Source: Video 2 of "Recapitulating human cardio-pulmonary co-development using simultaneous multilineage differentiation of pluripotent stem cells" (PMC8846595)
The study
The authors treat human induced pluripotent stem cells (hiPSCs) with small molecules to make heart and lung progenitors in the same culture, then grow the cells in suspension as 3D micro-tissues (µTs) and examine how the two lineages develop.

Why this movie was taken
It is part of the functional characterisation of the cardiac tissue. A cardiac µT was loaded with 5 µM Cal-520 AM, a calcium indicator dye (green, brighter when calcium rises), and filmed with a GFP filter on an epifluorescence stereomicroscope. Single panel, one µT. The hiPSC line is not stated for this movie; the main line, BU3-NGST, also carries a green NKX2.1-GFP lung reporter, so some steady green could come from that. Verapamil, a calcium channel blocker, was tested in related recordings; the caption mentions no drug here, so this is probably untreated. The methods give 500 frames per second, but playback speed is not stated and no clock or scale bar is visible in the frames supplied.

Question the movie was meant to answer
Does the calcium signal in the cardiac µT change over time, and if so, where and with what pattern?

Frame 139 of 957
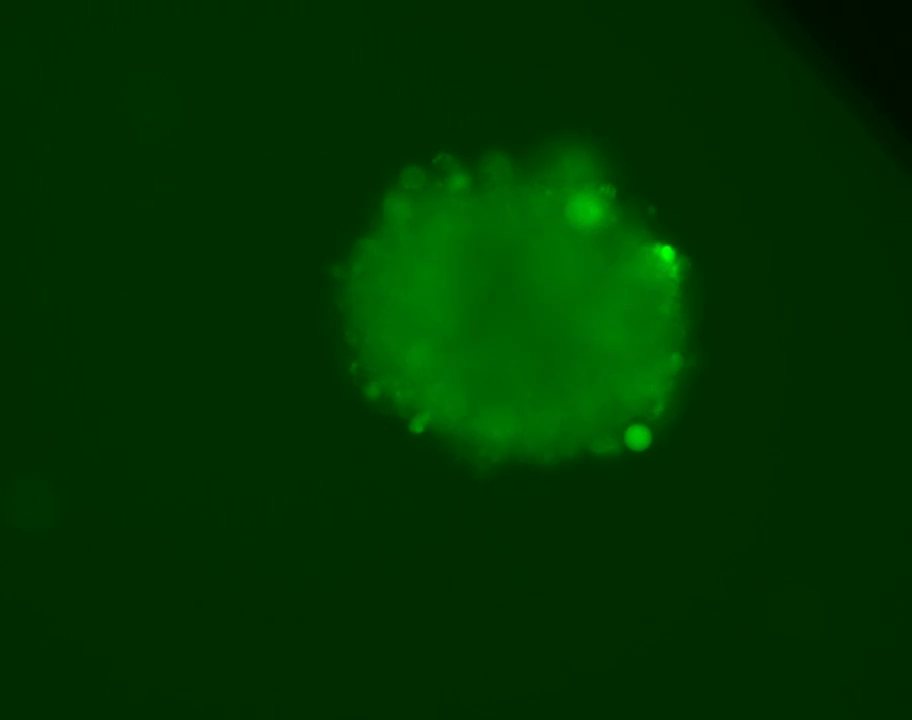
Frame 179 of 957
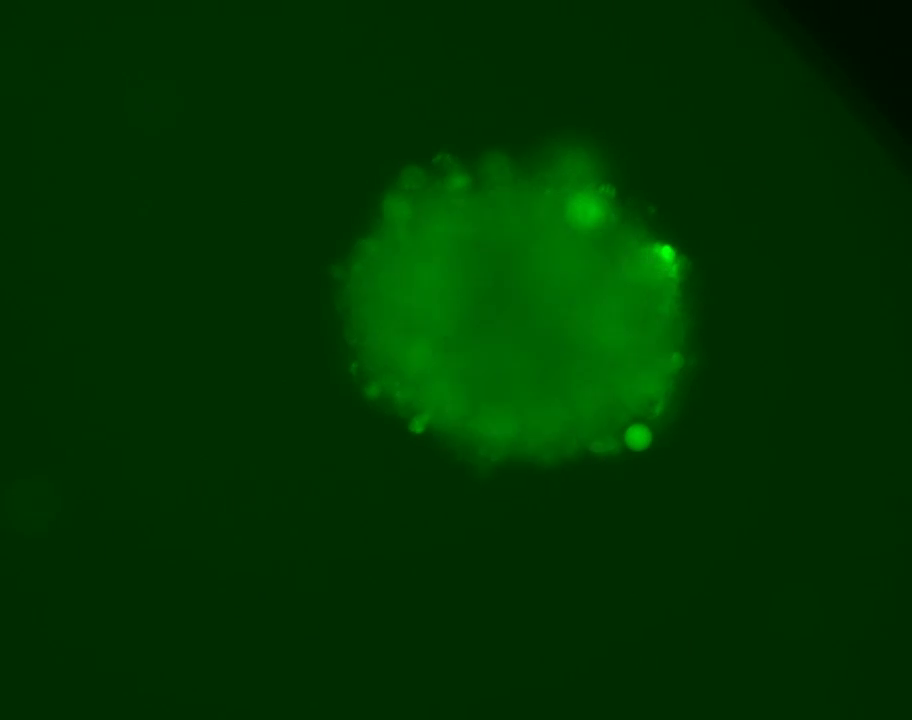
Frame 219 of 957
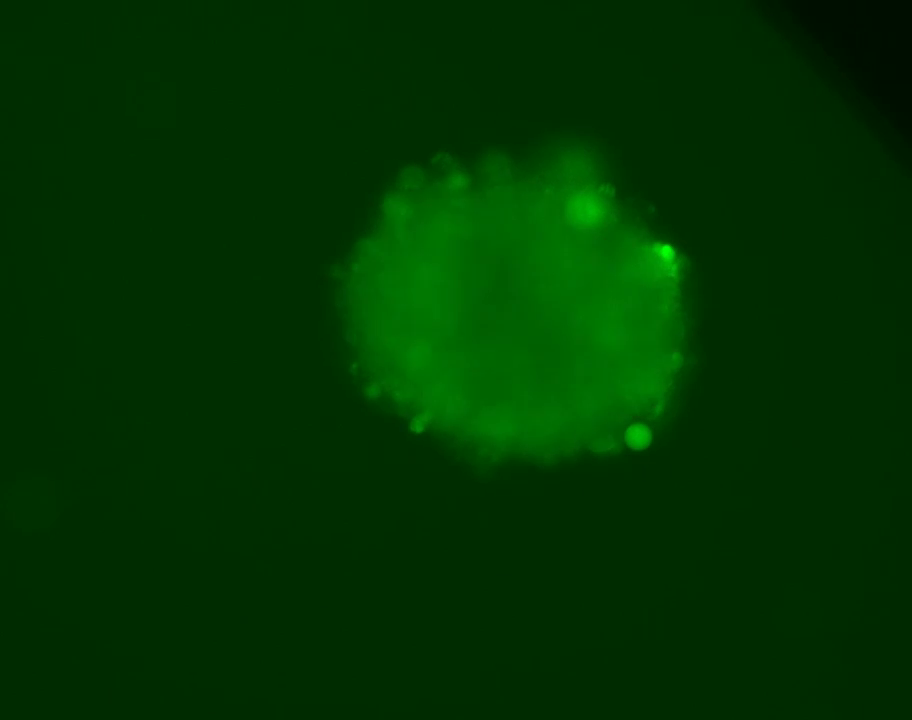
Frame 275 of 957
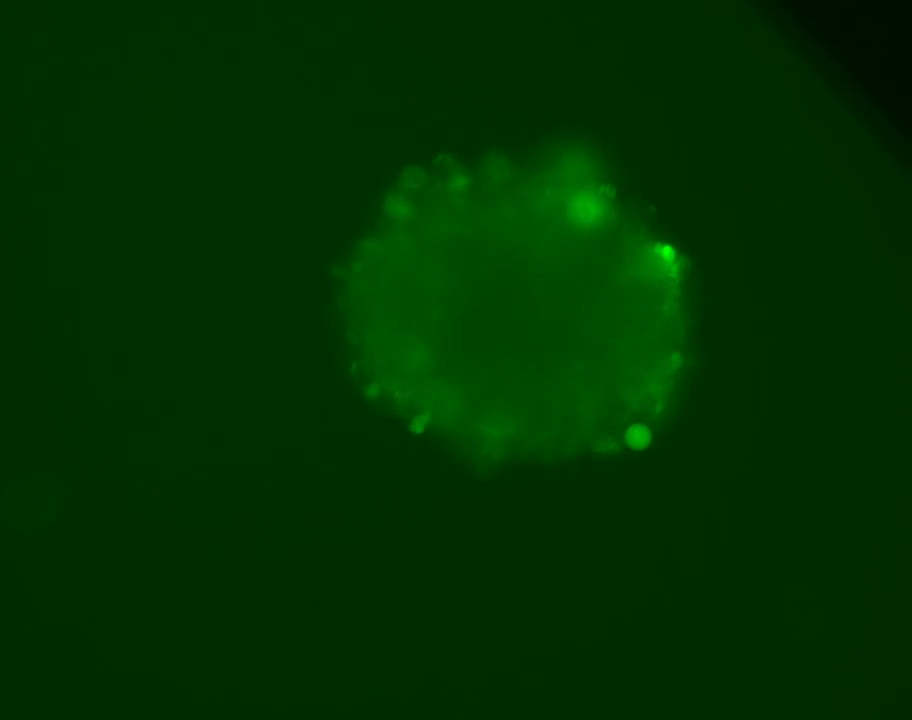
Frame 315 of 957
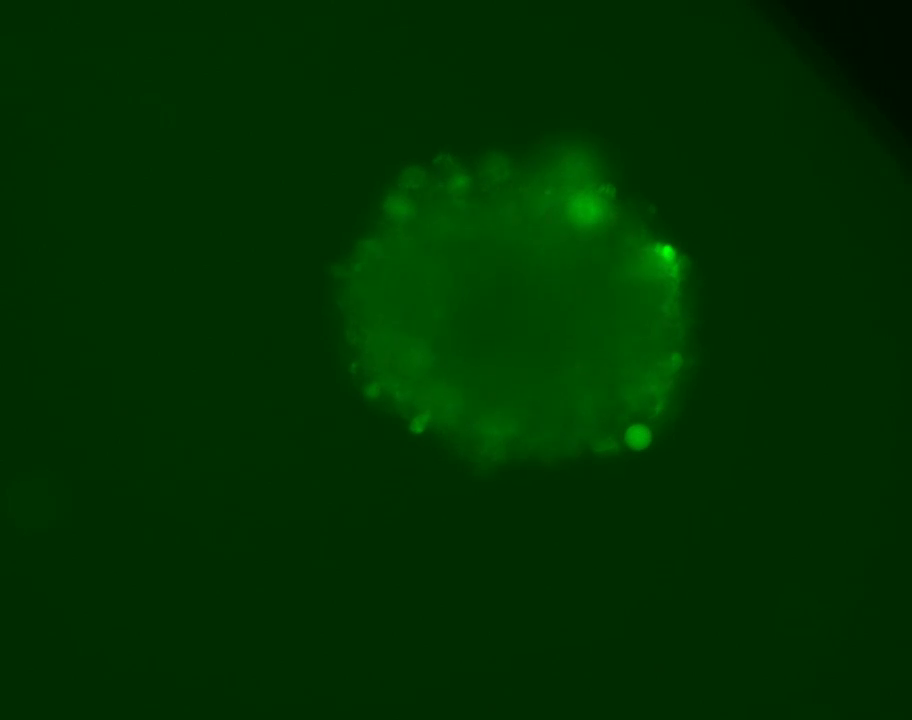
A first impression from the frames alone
A local second calcium rise follows only some shared beats and does not excite the tissue. Seen: this patch brightens with the shared transient and starts to fall. It then climbs again while the bulk is clearing, at about frames 103-111, 503-511 and 855-863, and returns to rest near 131, 533 and 880. The raised patch is clearest in the contact-sheet close-ups at 110 and 519 and fainter at 875. Each second rise starts about 7-8 frames after the shared upstroke and outlasts the main transient. The bulk beats again on time each time. Established: slow removal can prolong a transient but cannot make calcium climb again, whereas store overload can cause late release in cardiomyocytes. Inference: one cell or a small group makes a beat-triggered late release. It could be a weakly coupled cardiomyocyte, with coupled neighbours absorbing the current so that no extra beat follows, or a non-muscle cell releasing calcium through IP3 receptors after a neighbour's beat.

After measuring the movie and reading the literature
Rare late calcium waves follow certain heart-tissue beats
In one lab-grown ball of beating human heart tissue, a single cell-sized spot made a slow extra calcium wave after 3 of 24 shared beats, each time at about the same delay and in the same direction, while the tissue kept beating on time.

A ball of human stem-cell-derived heart tissue beats 24 times in this movie, and its calcium rises and falls almost everywhere together. One cell-sized spot beside a large round rim cell does something extra. After 3 of the 24 beats (3, 13 and 22), while the rest of the tissue is clearing its calcium, it brightens again, more slowly, and stays bright for much of the interval. The first reader described this correctly. Late signal on these beats is 8-16 grey levels above the surroundings, against a typical 1.1. Neighbour movement cannot explain it.

Two details go beyond the first report. In 3 of 3 events the late rise starts at the left end of the spot and crosses rightward over several frames; the 18 ordinary beats tested show no such front. A small partial rise after beat 9 lies near the same end. This resembles a self-propagating calcium wave. Also, half-rise comes 7.6-10.1 frames after the tissue's own, which three random timings would match about 1.6% of the time.

The cause is untested. A beat-triggered late release in a heart muscle cell is the best reading, but the spot has almost no beat signal of its own, so a stromal cell is a serious rival; the paper stains mesenchyme in these tissues. The next beat arrives on time, but neighbours are probably still refractory, so this does not show weak coupling. Store overload is an inference.

A second site shows a different schedule: its late signal is larger on exactly every fifth beat, 5 of 5, a pattern that survived a tissue-wide shuffle test at p = 0.001. It is a slower decay, not a second climb; it failed my stricter single-beat rule and does not show in pulse width. Four other sites gave one weak event each.

The paper uses the movie only to show calcium influx, and its plotted traces have one peak per beat. Seconds and micrometres cannot be recovered, so wave speed cannot be compared with published values. The nearest known result is late sparks and ripples in isolated rabbit heart cells; waves in single cells of drug-treated rat muscle are also known. What remains new is an intermittent, same-direction late wave at one fixed site in a human micro-tissue. It rests on three events in one tissue; the only other movie has no calcium dye.

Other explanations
1. NON-MUSCLE CELL (stromal or other) releasing calcium after neighbours beat or pull on it: about 30%. For: slow waveform; no distinct own beat signal; S100A4 mesenchyme is stained in these micro-tissues. Against: nothing decisive; no marker at this site.

2. FREE-RUNNING SLOW OSCILLATOR that only coincides with beats: about 10%. For: similar intervals (10 and 9 beats). Against: delay constant to about 2.5 frames (chance about 0.016), from only three events.

3. VOLTAGE-DRIVEN PROLONGED BEAT of the same cardiomyocyte (early-afterdepolarisation-like): about 7%. For: it falls in the late phase of the beat. Against: an ordered front takes several frames to cross the patch, which ordinary beats do not show. Cannot be excluded without a voltage dye.

4. MOVEMENT, FOCUS, LAMP OR COMPRESSION ARTEFACT: about 3%. Against: rim-cell motion is the same on every beat checked and over before the late peak; the residual is confined to one spot; ordinary beats show no comparable front.

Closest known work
NEAREST: PMC5796647 (opened by passages): late calcium sparks and ripples during the declining transient of isolated rabbit ventricular myocytes; ripples travel at about 114 um/s. Same: late, locally propagating release after a beat's upstroke. Differs: ripples are smaller, do not cross the whole cell and slow the decay; paced adult single cells. Left as new: a large, intermittent (3 of 24 beats), same-direction late wave at one fixed site inside a spontaneously beating human stem-cell tissue.

PMC6062622 (opened by passages): rat trabeculae with caffeine and isoproterenol show calcium waves between stimulated beats in four of six neighbouring cells, with preferred latency. Same: single-cell waves in beating tissue. Differs: drug-induced, between beats, and they synchronise to produce contractions.

PMC3656860 (opened by passages): theory; many cells must release together to overcome their neighbours' load. Bears on the absence of an extra beat; no such recording.

PMC4290493 (opened by passages): adjacent myocytes in intact mouse heart differ in transient kinetics; no intermittent second rise in the passages read.

PMC4632504 (opened by passages): cardiomyocyte-fibroblast co-culture; no fibroblast calcium wave in the passages read.

Ten searches of titles and abstracts found no matching cardiac micro-tissue.

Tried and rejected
Rim-cell motion, saturation and duplicate frames as causes. Effect on the next beat: none found. A general beat conduction delay as the source of the travel: absent on 18 ordinary beats. A 1-in-4 pattern at 620,250: mostly lost after phase correction, only beat 10 stands out. Exact-pattern hits at 594,196, 624,310 and 528-534,430: not claimed, since 80% of beat-order shuffles also gave at least one hit, though none reached the real total of 12 in 300. The dip of the patch on the beat after each event is at least partly its decaying raised baseline. Checks failed on an indexing error; a check is the corrected run. The first residual map without local subtraction gave many small peaks from beat-timing differences and is used only for the main patch and its beat-9 partial event.

